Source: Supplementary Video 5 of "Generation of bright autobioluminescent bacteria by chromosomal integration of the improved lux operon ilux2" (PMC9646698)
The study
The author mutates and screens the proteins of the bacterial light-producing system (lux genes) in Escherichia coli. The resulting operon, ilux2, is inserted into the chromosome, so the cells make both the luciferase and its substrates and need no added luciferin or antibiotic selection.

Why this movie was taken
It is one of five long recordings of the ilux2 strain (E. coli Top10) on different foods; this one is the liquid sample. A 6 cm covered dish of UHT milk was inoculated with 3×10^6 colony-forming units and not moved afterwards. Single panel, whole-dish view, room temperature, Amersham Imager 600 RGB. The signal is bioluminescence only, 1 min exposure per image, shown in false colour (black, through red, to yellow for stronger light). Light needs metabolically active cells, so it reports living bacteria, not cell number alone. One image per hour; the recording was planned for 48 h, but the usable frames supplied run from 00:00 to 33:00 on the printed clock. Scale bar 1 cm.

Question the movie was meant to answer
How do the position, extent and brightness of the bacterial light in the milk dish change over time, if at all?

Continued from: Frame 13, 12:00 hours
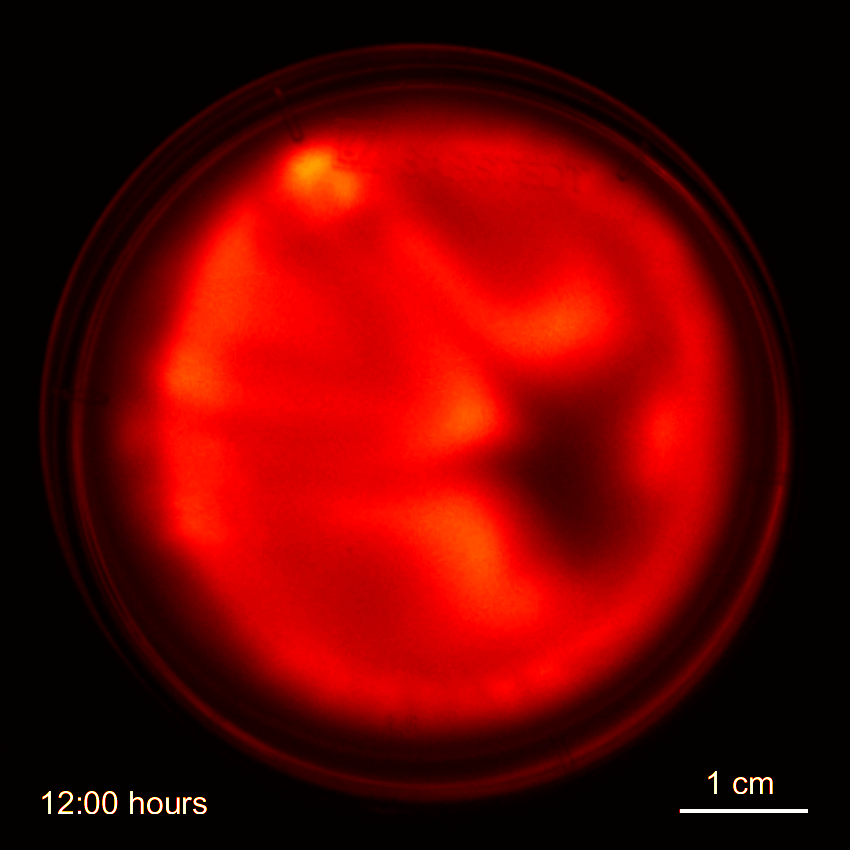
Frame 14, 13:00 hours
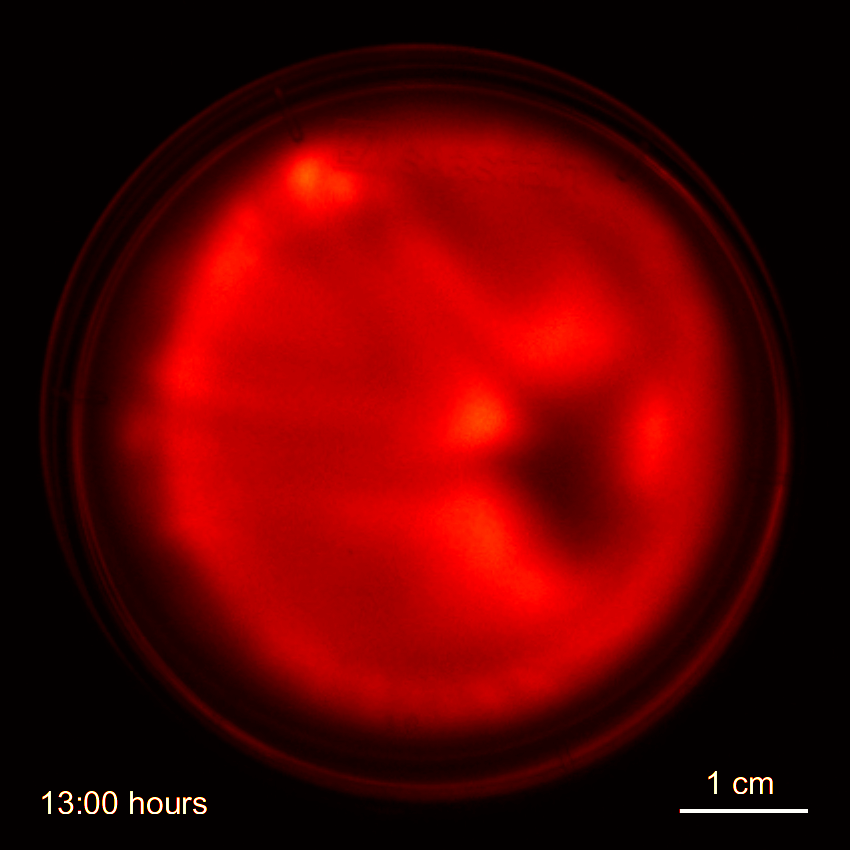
The bacteria are now losing light across nearly the whole dish, so output per active cell is probably falling even if cell number is still rising. The left interior and left wall, which gained over the previous two hours, dim together with the lower populations and the upper wall core. Only the dark pocket and its borders brighten, its darkest part by about a fifth, and that gain is far too small to have received their cells, so mixing, which I used to explain part of the earlier evening-out, cannot account for this loss.

Oxygen shortage could do this: a dense population can respire oxygen faster than it enters through the still surface, starving LuxAB. But outside the sparsest milk, bright and dim regions all lose about 15%, which fits a limit now shared across the dish. The populations bordering the pocket lose less than the interior behind them: the central tip becomes a compact spot, and the right-hand spot roughly holds. Both creep 1 mm or so toward the pocket, probably carried by flow or favoured by oxygen left there. Nutrient limitation, acidification or sinking could contribute. Such a fall in light does not show that cells have died.

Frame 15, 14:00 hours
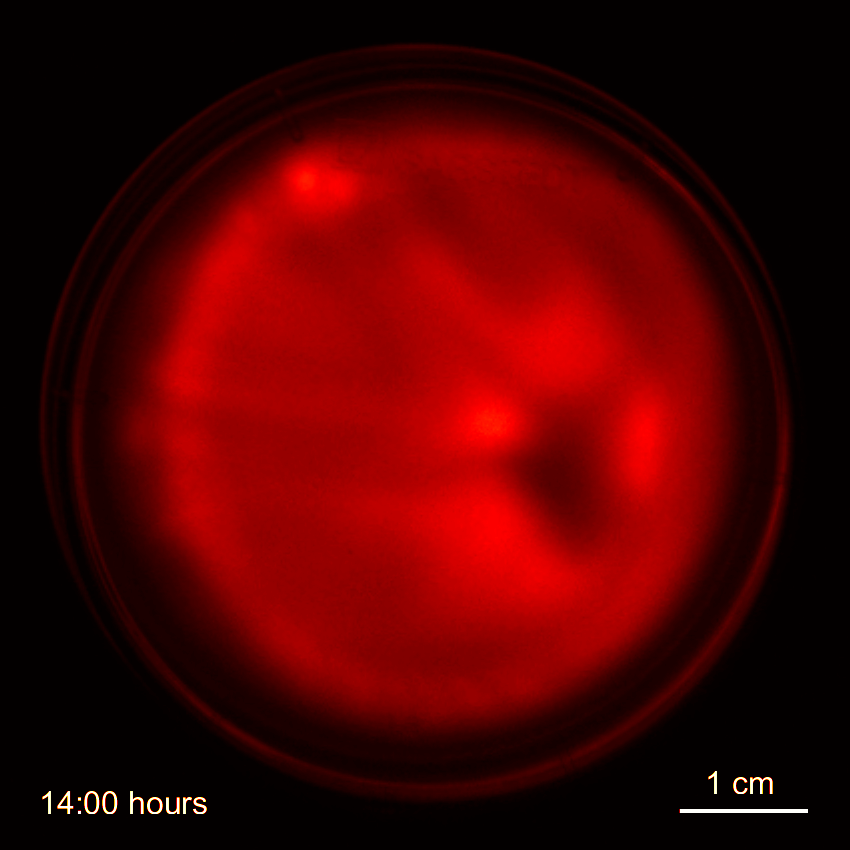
The bacteria are making less light for a second hour, and the pattern stays mostly in place as it dims, so output per cell is probably still falling. The fronts facing the dark pocket now lose light too: the inner end of the upper loop, the lower arc and the central tip weaken by about 13 to 16%, along with the upper wall core. Their advantage an hour ago was partial and short-lived, as expected if their own oxygen or food is also being used up.

The right-hand spot loses only about half that share, and the pocket itself still brightens by some 15%, the only part of the dish that gains. The spot and the central tip each shift about 1 mm toward the pocket from opposite sides, narrowing it. A drift in one direction cannot do that. Converging flow could, or the zone of active luciferase may advance as cells behind it run down while the sparser ones ahead still have oxygen and nutrients. The remaining glow shows that many cells are still alive.

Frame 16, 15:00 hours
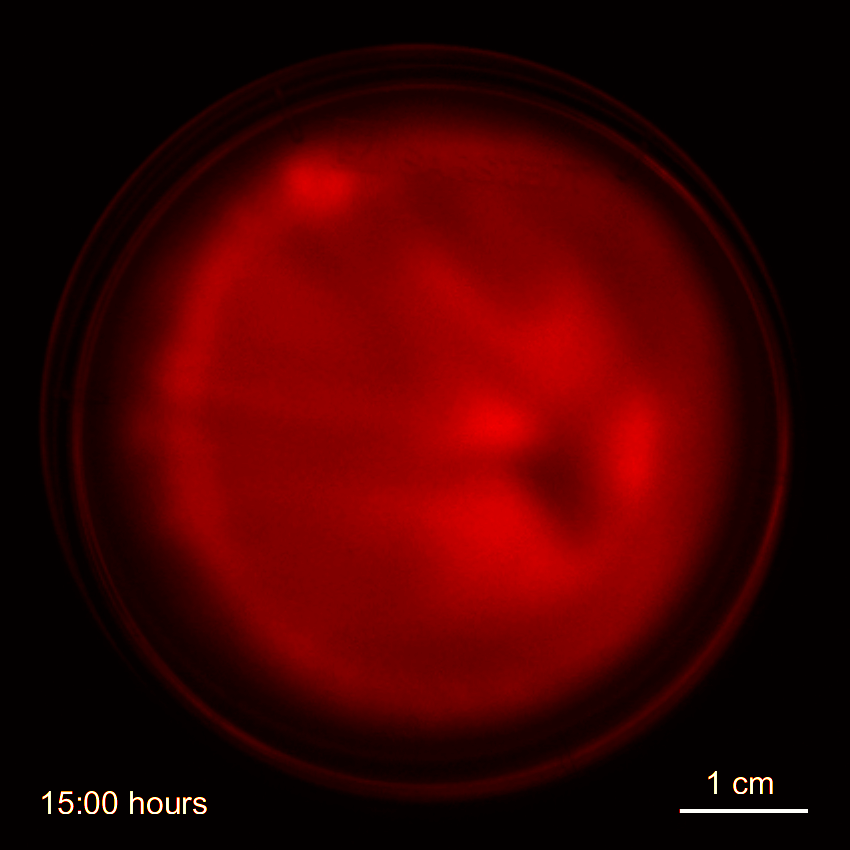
The bacteria lose light for a third hour, and the right-hand spot, which had dimmed only slightly, now fades about as fast as the central tip and lower arc. Because the pattern mostly stays put as it fades, falling output per cell still explains this better than transport.

Bright and dim populations again lose nearly the same share, about 15% in the hour, although the upper wall core loses more. A limit felt alike by dense and sparse milk fits general exhaustion better than local crowding. The exception is the dark pocket, which still brightens by about a sixth: its few cells reach the end of their rise hours after the crowded regions did, as expected if each population stops when its own local supply runs out.

The pocket keeps narrowing, mainly as the right-hand spot creeps another 1 mm or less inward while the tip barely moves. Growth or mixing of cells into the pocket probably contributes.

Because Top10 should not use lactose, acid made from lactose is unlikely to be the cause. Exhaustion of the milk's smaller usable nutrients is a credible alternative to oxygen shortage.

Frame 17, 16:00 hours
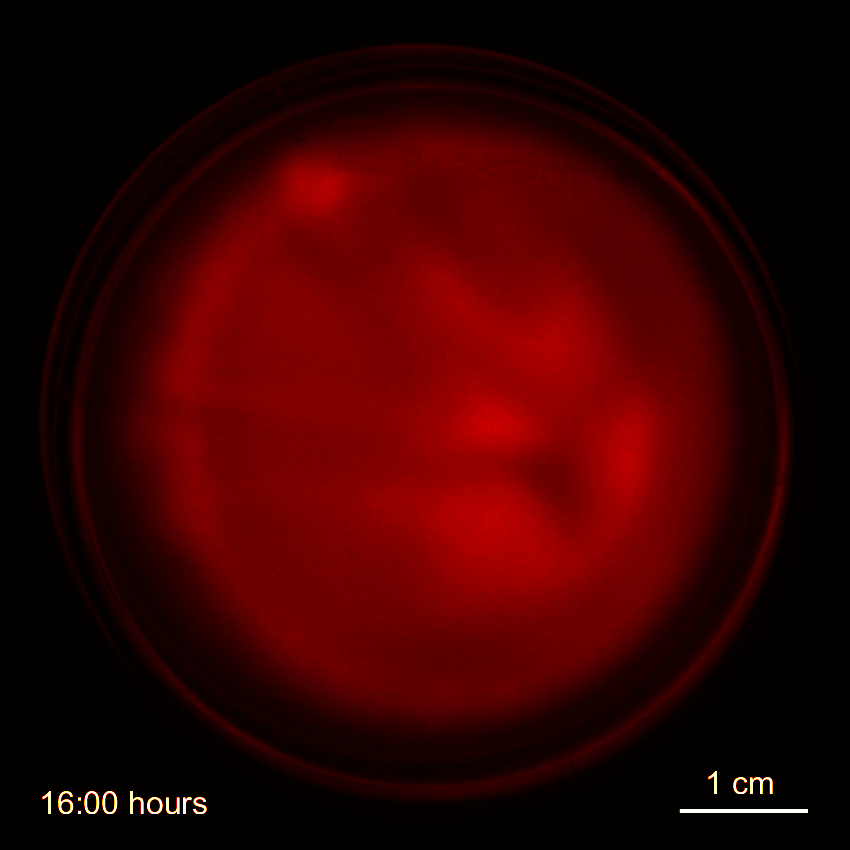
The bacteria lose light for a fourth hour, and almost everywhere at once: the upper wall core, central tip, right-hand spot, lower arc and sparser left interior all dim in place. Dense and sparse regions again fade by a broadly similar share, about 15% in the hour, so crowding alone does not explain the loss. A dish-wide limit on output per cell seems likelier.

A fixed oxygen supply through the surface should eventually hold light near a plateau. Continued decline instead suggests that respiration is taking a growing share, since E. coli's terminal oxidases bind oxygen very tightly, or that cells are running short of nutrients and reducing power for LuxAB.

The dark pocket is the exception, roughly holding its faint light while it shrinks. The right-hand glow spreads inward by a millimetre or less as the tip stays put, so slow mixing or growth probably still adds active cells there.

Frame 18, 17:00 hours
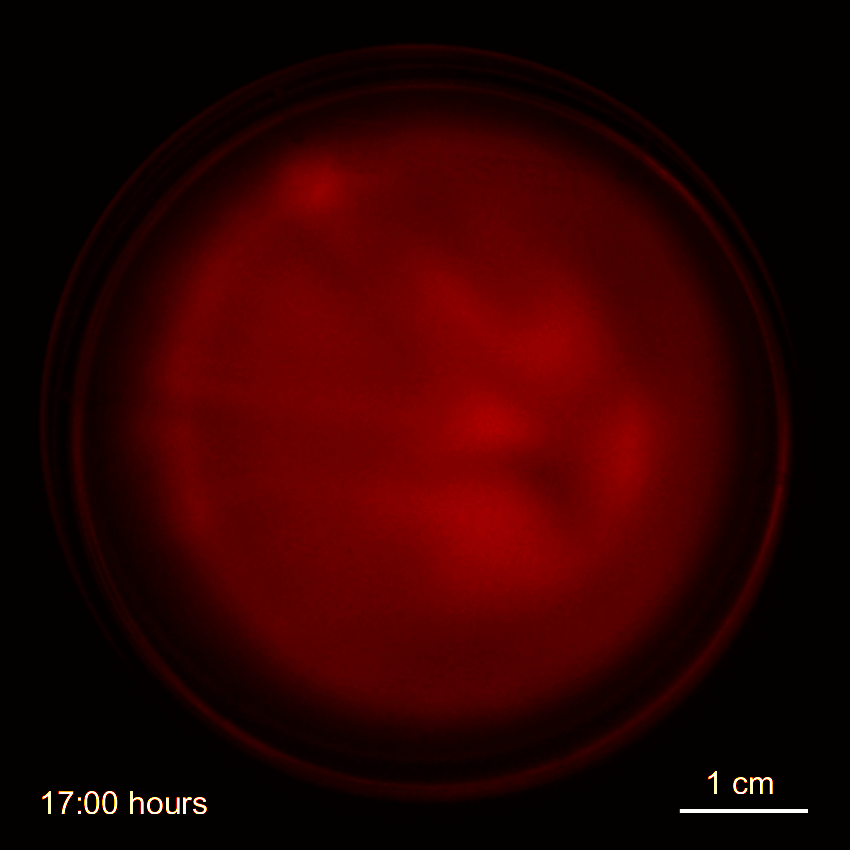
The bacteria lose light for a fifth hour, almost everywhere and nearly in place, so falling output per cell remains the best explanation. The central tip, right-hand spot and lower arc all weaken without moving noticeably. The upper wall core dims and blurs perhaps slightly more, so some of its cells may also be spreading out.

The dark pocket is no longer an exception: its middle now fades slightly too, even as its edges soften. Any cells still arriving or dividing there no longer offset the fall in output, which supports a dish-wide limit.

The surviving pattern shows that stirring is now weak and that crowded milk still shines more than sparse milk. Oxygen entering evenly at the surface would tend to flatten those differences if it alone set the light. Cells slowing as nutrients run short, with less FMNH2 and aldehyde for LuxAB, therefore probably contribute. The gradual fade gives no sign of sudden mass death.

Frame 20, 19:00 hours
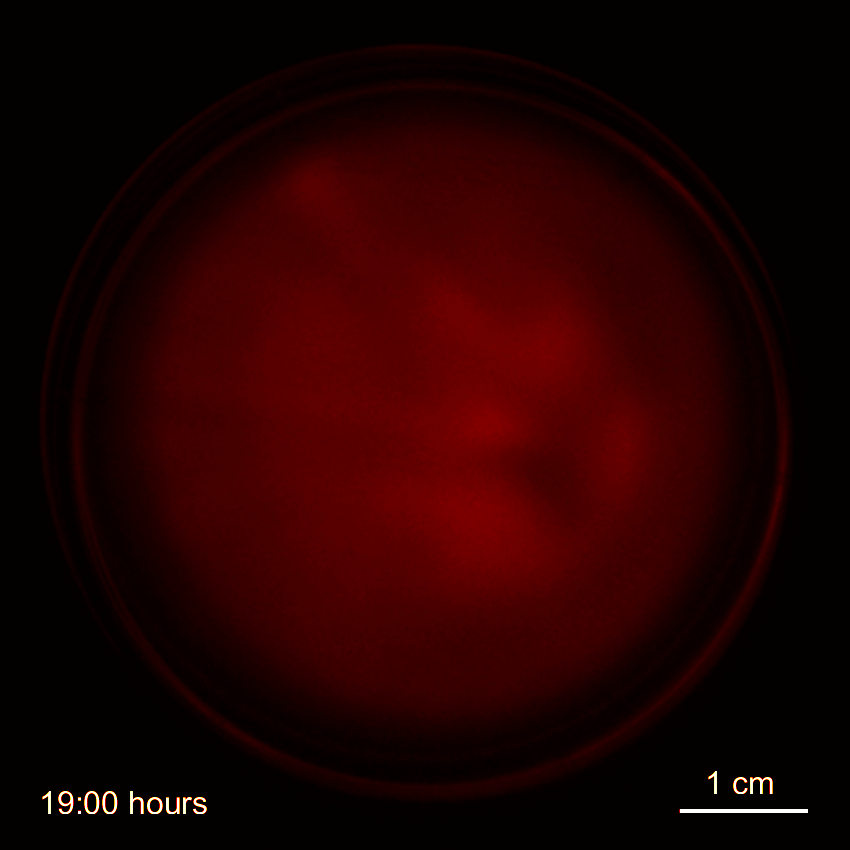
The bacteria keep losing light through a sixth and seventh hour, with no sudden drop, so output per cell probably continues to fall as reducing power, nutrients or oxygen run short. The central tip, lower arc and upper loop's inner end dim nearly in place.

The loss is now uneven. The left wall band fades into its surroundings by 18:00, and the right-hand spot loses about 31% in two hours against 22 to 24% for the central tip and lower arc, leaving the centre-right as the main glow. Cells near the wall may be running down sooner, sinking or mixing inward, though a dim edge also drops from view first.

The dark pocket has almost stopped narrowing, with its flanking glows about 1 cm apart throughout, so growth or mixing no longer fills it visibly. Flow may not have ended: by 19:00 the upper wall core has a faint tail toward the centre, suggesting that a weak current is drawing its cells inward. The remaining glow still comes from living cells.

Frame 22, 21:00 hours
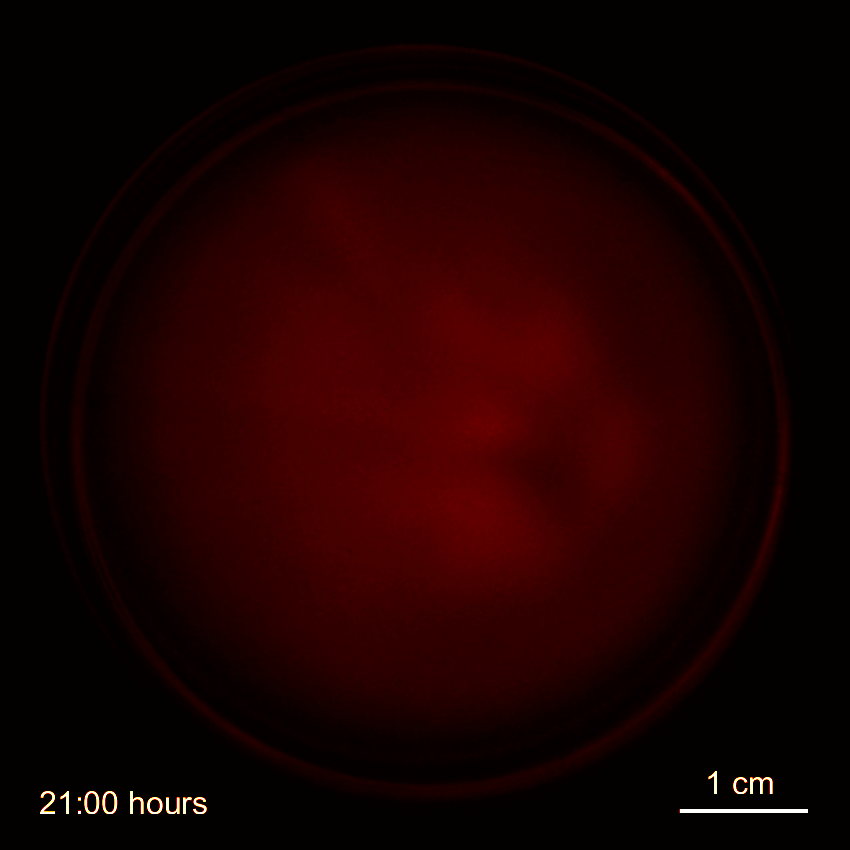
The bacteria keep losing light for two more hours, at a steady pace and nearly in place, so output per cell is probably still falling. The central tip, lower arc and inner end of the upper loop all dim without moving noticeably and remain the main glow. The dark pocket keeps its position and shape, so stirring there is now very slow.

The populations near the wall fade into their surroundings first. The upper wall core weakens by 20:00 and is almost gone by 21:00, leaving only its faint inward streak, while the right-hand spot blurs into a diffuse glow. An inward current could have drawn out the upper core, but no region brightens to receive its cells, so lower activity must contribute.

If oxygen alone were limiting, cells slowing their respiration should leave more for LuxAB, yet no rebound appears. That favours starving cells making less FMNH2, aldehyde or new luciferase, though it does not exclude oxygen shortage. The surviving glow still means living cells.

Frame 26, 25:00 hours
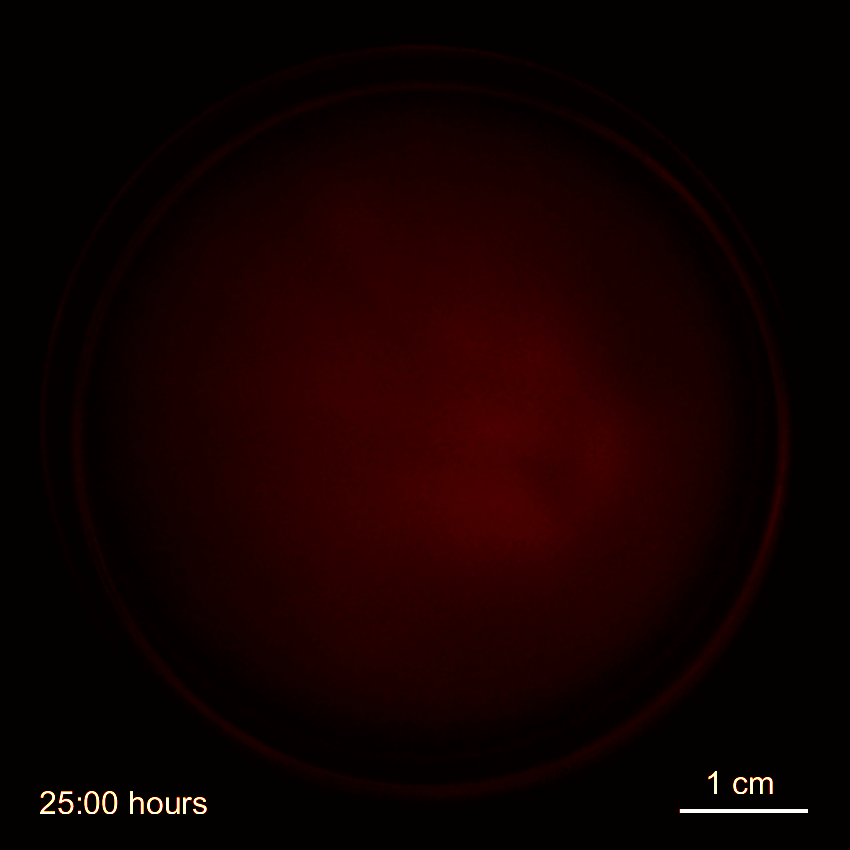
The bacteria lose light ever more slowly, from about 12% an hour to under 5%, and in and around the dark pocket the fall has just reversed. The pocket's darkest milk reaches its minimum near 23:00 and is about 15% brighter by 25:00. The right-hand glow regains about 10% in the last hour, while the central tip and lower arc merely hold. Elsewhere the slow run-down of output per cell continues: the left interior and the populations toward the walls fade furthest, and the upper loop's inner end blurs.

The sparsest cells, which were the last to stop brightening, are thus the first to recover. Oxygen may return there first as respiration slows, or these cells may have found another food; mixing of active cells across the border is an alternative.

That pocket is also shrinking and losing contrast, partly because its own milk brightens. The right-hand glow creeps about 1 mm toward it over the four hours, and the lower arc's brightest point shifts about 2 mm toward it in the last hour. Such shifts could come from weak flow or from changing activity. The persistent glow shows that some cells remain metabolically active a day after inoculation.

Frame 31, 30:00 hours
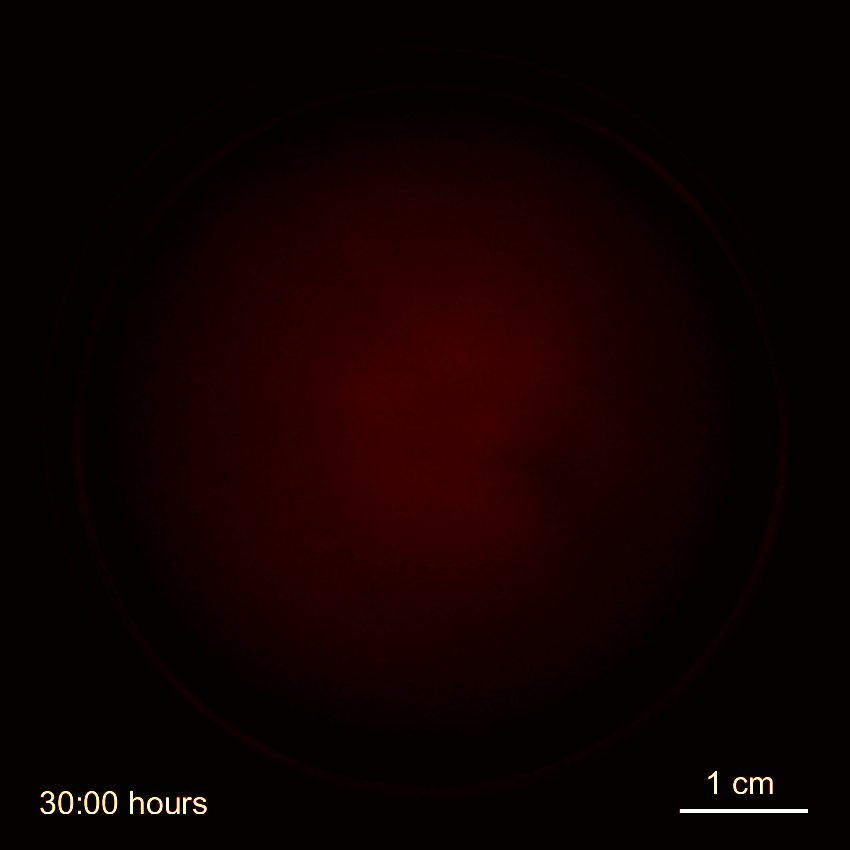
The bacteria recover in a wave that crosses the dish, so my earlier "no rebound" no longer holds. The gain leaves the dark pocket by 26:00 as a ring through the central tip, lower arc and upper loop, while milk along the lower wall also brightens. By 27:00 it is a band through the left-of-centre milk, by 29:00 it lies in the upper left, and by 30:00 only a remnant near the upper wall still gains. The front advances about 5 mm an hour, and each place brightens by some 10 to 30% for two or three hours. About two-thirds of the dish takes part, yet the total light barely changes from 25:00 to 28:00 because regions recover in turn.

Cells there were therefore dimmed but not dead. The tip and notch barely move, which favours changing activity over bulk flow. As respiration slows, oxygen may again reach LuxAB, or starving cells may switch to another food, such as acetate or peptides. The order does not simply follow how crowded each region was, so spreading oxygen, a diffusing product or slow currents may link neighbours.

A fall follows the wave: the right-hand glow weakens from about 27:00, opening the pocket toward the wall, and by 30:00 nearly the whole dish is dimming, leaving a diffuse central glow. Whatever supported the recovery is probably running out, but some cells remain active.

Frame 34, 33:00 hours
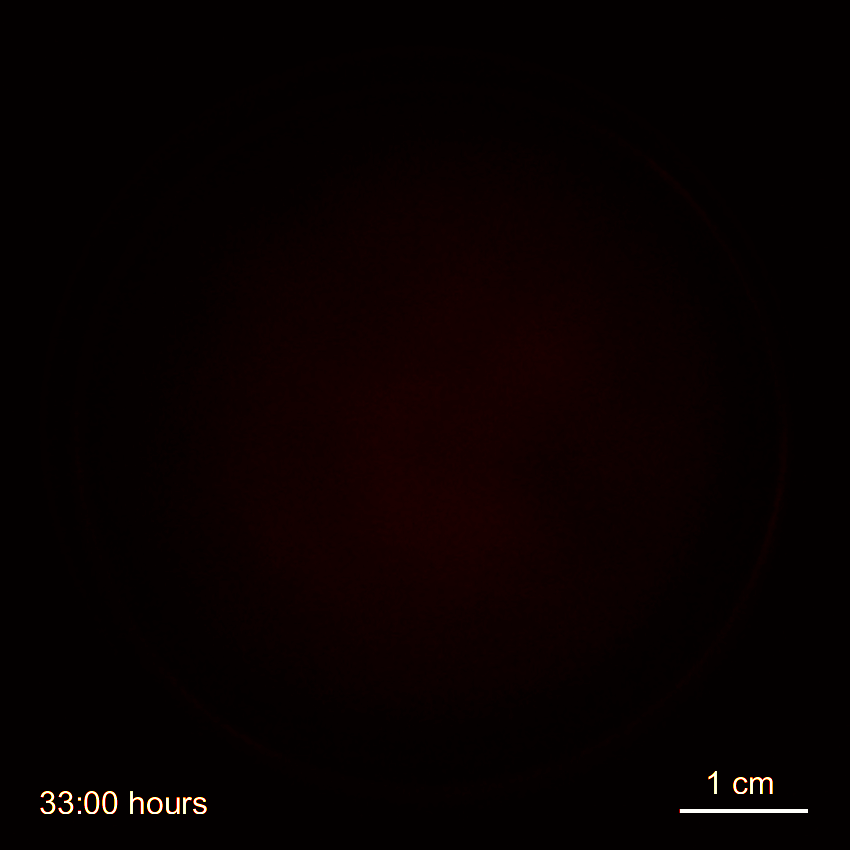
The bacteria are now running down across the whole dish, and no second recovery appears in these three hours. The light falls by about a quarter in each of the first two hours and a fifth in the third, faster than during the long fade before. The regions that recovered early dim first: by 31:00 the milk beside the dark pocket has weakened to leave a curved band left of and above the centre, and by 33:00 that band has faded too. No region brightens to receive its cells, so falling activity explains this better than transport. Whatever fed the recovery, perhaps a secondary food or returning oxygen, is probably spent, leaving too little FMNH2, ATP and NADPH to supply LuxAB and renew its aldehyde.

The remaining glow is faint but not even. Milk left of the pocket still shines about twice as strongly as the pocket itself, which has merged with the equally dim milk toward the right wall. The remaining glow means some cells are still metabolically active at 33 hours. Starved, dormant and dead cells would all look dark here, so the fade alone does not measure survival.

